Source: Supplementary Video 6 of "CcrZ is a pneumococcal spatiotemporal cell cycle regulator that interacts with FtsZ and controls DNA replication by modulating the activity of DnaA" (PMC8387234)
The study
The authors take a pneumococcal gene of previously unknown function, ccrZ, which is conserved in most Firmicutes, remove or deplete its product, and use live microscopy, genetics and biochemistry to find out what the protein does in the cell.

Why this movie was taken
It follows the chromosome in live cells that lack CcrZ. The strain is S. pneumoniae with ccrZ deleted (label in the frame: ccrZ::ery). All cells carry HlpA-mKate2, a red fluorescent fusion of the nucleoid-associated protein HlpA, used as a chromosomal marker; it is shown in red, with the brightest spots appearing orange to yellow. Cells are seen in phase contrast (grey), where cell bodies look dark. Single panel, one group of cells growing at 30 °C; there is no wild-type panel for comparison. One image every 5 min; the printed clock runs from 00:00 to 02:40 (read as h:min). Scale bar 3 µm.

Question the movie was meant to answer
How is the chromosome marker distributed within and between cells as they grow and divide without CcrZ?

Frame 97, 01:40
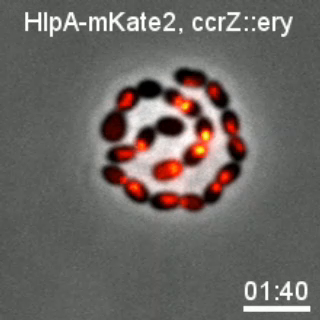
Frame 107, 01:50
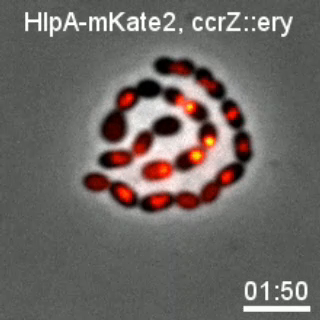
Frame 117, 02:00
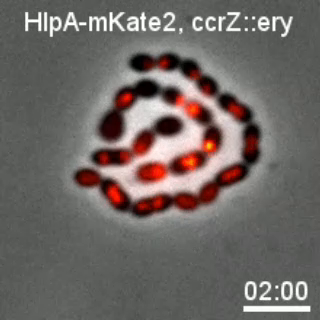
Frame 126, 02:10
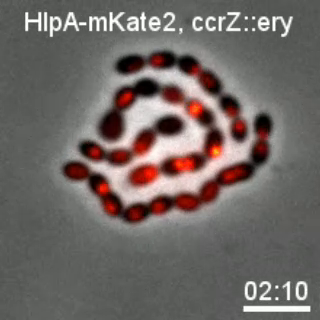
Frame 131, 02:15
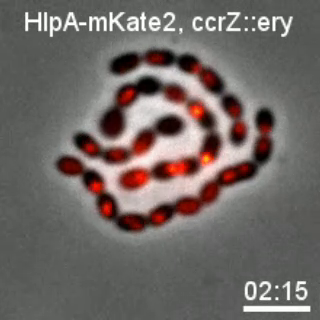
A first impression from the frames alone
Loss is one-sided: one daughter's nucleoid dissolves while its sister cycles on within about 25-35 minutes. Seen: in each pair the septum-side focus disappears in one daughter only. The sister's nucleoid stays compact, moves inward and is shared at its next division by 02:10-02:15. Established: a septum that cuts a single shared chromosome should leave DNA ends on both sides. Inference: the survivor may hold a complete chromosome and the victim only part of an unfinished copy, or the survivor may repair its end while the victim lacks a template and is digested. Which is true would show what the trapped DNA was, and this is not explained by late initiation alone.

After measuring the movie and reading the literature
After a cut, one sister's chromosome marker disperses
In four related pairs of dividing bacteria lacking CcrZ, the DNA-marker spot beside the new dividing wall spread through one daughter, which then grew little, while the other daughter kept a compact spot and divided again.

What cannot be tested comes first: this movie shows HlpA, a DNA-binding protein, not DNA. No dye, locus label or break reporter was imaged in these cells, so a cut, DNA loss and repair are all inferred.

Pneumococci lacking CcrZ start copying their chromosome late, and the dividing wall can close on unfinished DNA; the authors call the result guillotined. The question is what follows on each side. In 4 of 4 named pairs, both daughters hold marker near the shared septum at 95-100 min. In one daughter the focus then spreads through the cell within 5-10 min. Unevenness drops from 1.1-1.4 to 0.3-0.5 while sisters stay at 0.76-0.90, and total signal is roughly kept. Pair 1 is the weakest: its hazy cell never becomes even. Hazy cells then grow 9-20% in 35-50 min, whereas sisters double or share their nucleoid at 115-135 min. At 155 min, 14 of 14 descendant bodies have compact signal, but that is only about one generation, and one of them shows a new septal focus of unknown fate.

Three more pairs look one-sided. They are less secure: the right-branch pair is not separated by unevenness, the inner-chain event falls in a brightness dip after a twofold signal loss, and in two of the three the sister did not clearly go on dividing.

My preferred account, at about even odds, is that the septum breaks a joined, incompletely copied chromosome; the daughter with the incomplete part loses nucleoid structure and frees HlpA. Two results pull the other way. The future hazy cell starts with about half the pair's signal, and in 3 of 4 pairs its share falls before dispersal, as expected if FtsK moves DNA to the sister. Repair in the survivor is not excluded; recA and rexAB knockdowns were neutral in the authors' bulk screen. Chance is not excluded either: four one-sided pairs would arise one time in five if each side failed independently half the time, and these pairs are relatives.

Fig. 4a shows this movie mirrored and marks only the left-end guillotined cell; one-sidedness, timing and sister fate were not found in the text, figures and supplement passages examined. E. coli recB mutants are the nearest precedent: septal breakage gives a dead daughter with a truncated chromosome and a viable sister. What remains new is the unequal fate in 4 pairs of one pneumococcal movie. Origin and terminus labels with a DNA dye would decide.

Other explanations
1. Transfer: FtsK moves trapped DNA to the sister and haze is leftover HlpA (about 0.25). For: H share falls from 85 to 95-100 min in 3 of 4 pairs (pair 2 0.50 to 0.30, pair 3 0.53 to 0.43, pair 4 0.49 to 0.36); H5 total halves before dispersal; ftsK knockdown worsens ccrZ depletion; E. coli FtsK can move most of a chromosome (abstract). Against: pair 1 share does not fall (0.45-0.49), and the H total does not drop during dispersal itself. Segmentation blur between neighbours could shift shares. 
2. Repair in the survivor but not in the victim (about 0.12). For: a cut should leave ends on both sides. Weak evidence against: recA-region and rexAB sgRNAs neutral (dFC 0.18 and 0.02, adjusted p 1), bulk knockdown only. 
3. Chance sidedness (overlaps with the others, not excluded): if each side failed independently half the time, exactly one failure given at least one is 2/3 per pair, so 0.20 for four pairs and 0.06 for seven; lower failure rates make one-sidedness expected. The four pairs are close relatives. 
4. Decondensed but intact nucleoid (about 0.1). Against: little growth and no re-compaction to the end. Needs a DNA dye. 
5. Focus or display artefact (about 0.03 for the four pairs): their dispersals come before the 120-135 min dip, neighbours stay compact in the same images, and haze persists. Not excluded as a contributor for the inner chain.

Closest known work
Nearest: PMC5862497 (opened, passages): E. coli recB; septum closure breaks one sister terminus, giving one dead daughter with a truncated linear chromosome and one viable daughter with the circular one. Same: loss at the septum in one daughter, viable sister. Differs: E. coli, repair mutant, terminus locus rather than whole nucleoid, heritable, slow degradation. 
PMC5638614 (opened, passages): terminus focus lost in one daughter only in about 16-18% of recB divisions; in ftsK recB both daughters lost it in 12%. It also reports about 20% focus-less cells in a RecB+ ftsK ATPase mutant, so loss without a recB mutation is not new in itself. 
PMC5345879 (opened, passages; pumping figure from abstract): FtsK moves up to 80% of an E. coli chromosome; no dispersal. 
PMC5540599 (opened, passages): S. aureus noc, guillotining mentioned, no daughter fates. 
PMC12014288 (opened, passages): pneumococcal HU; no one-sided dispersal in the passages read. 
PMC9635670 (abstract only): recBC needed in E. coli dnaA46. 
What is left as new: the timing, rough conservation of the marker and the unequal fate of the two daughters in a pneumococcal ccrZ mutant, in 4 pairs of one movie.

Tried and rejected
Brightness/focus dip as the cause in the four pairs: rejected, dispersals come earlier and persist. Bleaching or leakage of the marker at dispersal: rejected for the four pairs, totals roughly kept. Exclusive to the four pairs: not so, 3 more candidates. 'The sister always cycles on': rejected, 2 of 7 did not clearly do so. 'Transfer only in pair 2', from my first version: wrong, the share falls in 3 of 4 pairs. Sister nucleoid moves inward (offset 95 to 110 min: S1 0.46 to 0.27, S2 0.18 to -0.05, S3 0.50 to 0.14, S4 0.39 to 0.30): weak in S4, whose value rose from 0.24 at 105 min. First reader's refutation test, survivors losing DNA later: not seen in 14 of 14 descendant bodies at 155 min, but follow-up is about one generation, and one S3 descendant shows the dark-cell-with-septal-focus pattern at the end, fate unseen; the DNA-dye half of the test cannot be run. First segmentation missed bright cells and was redone.

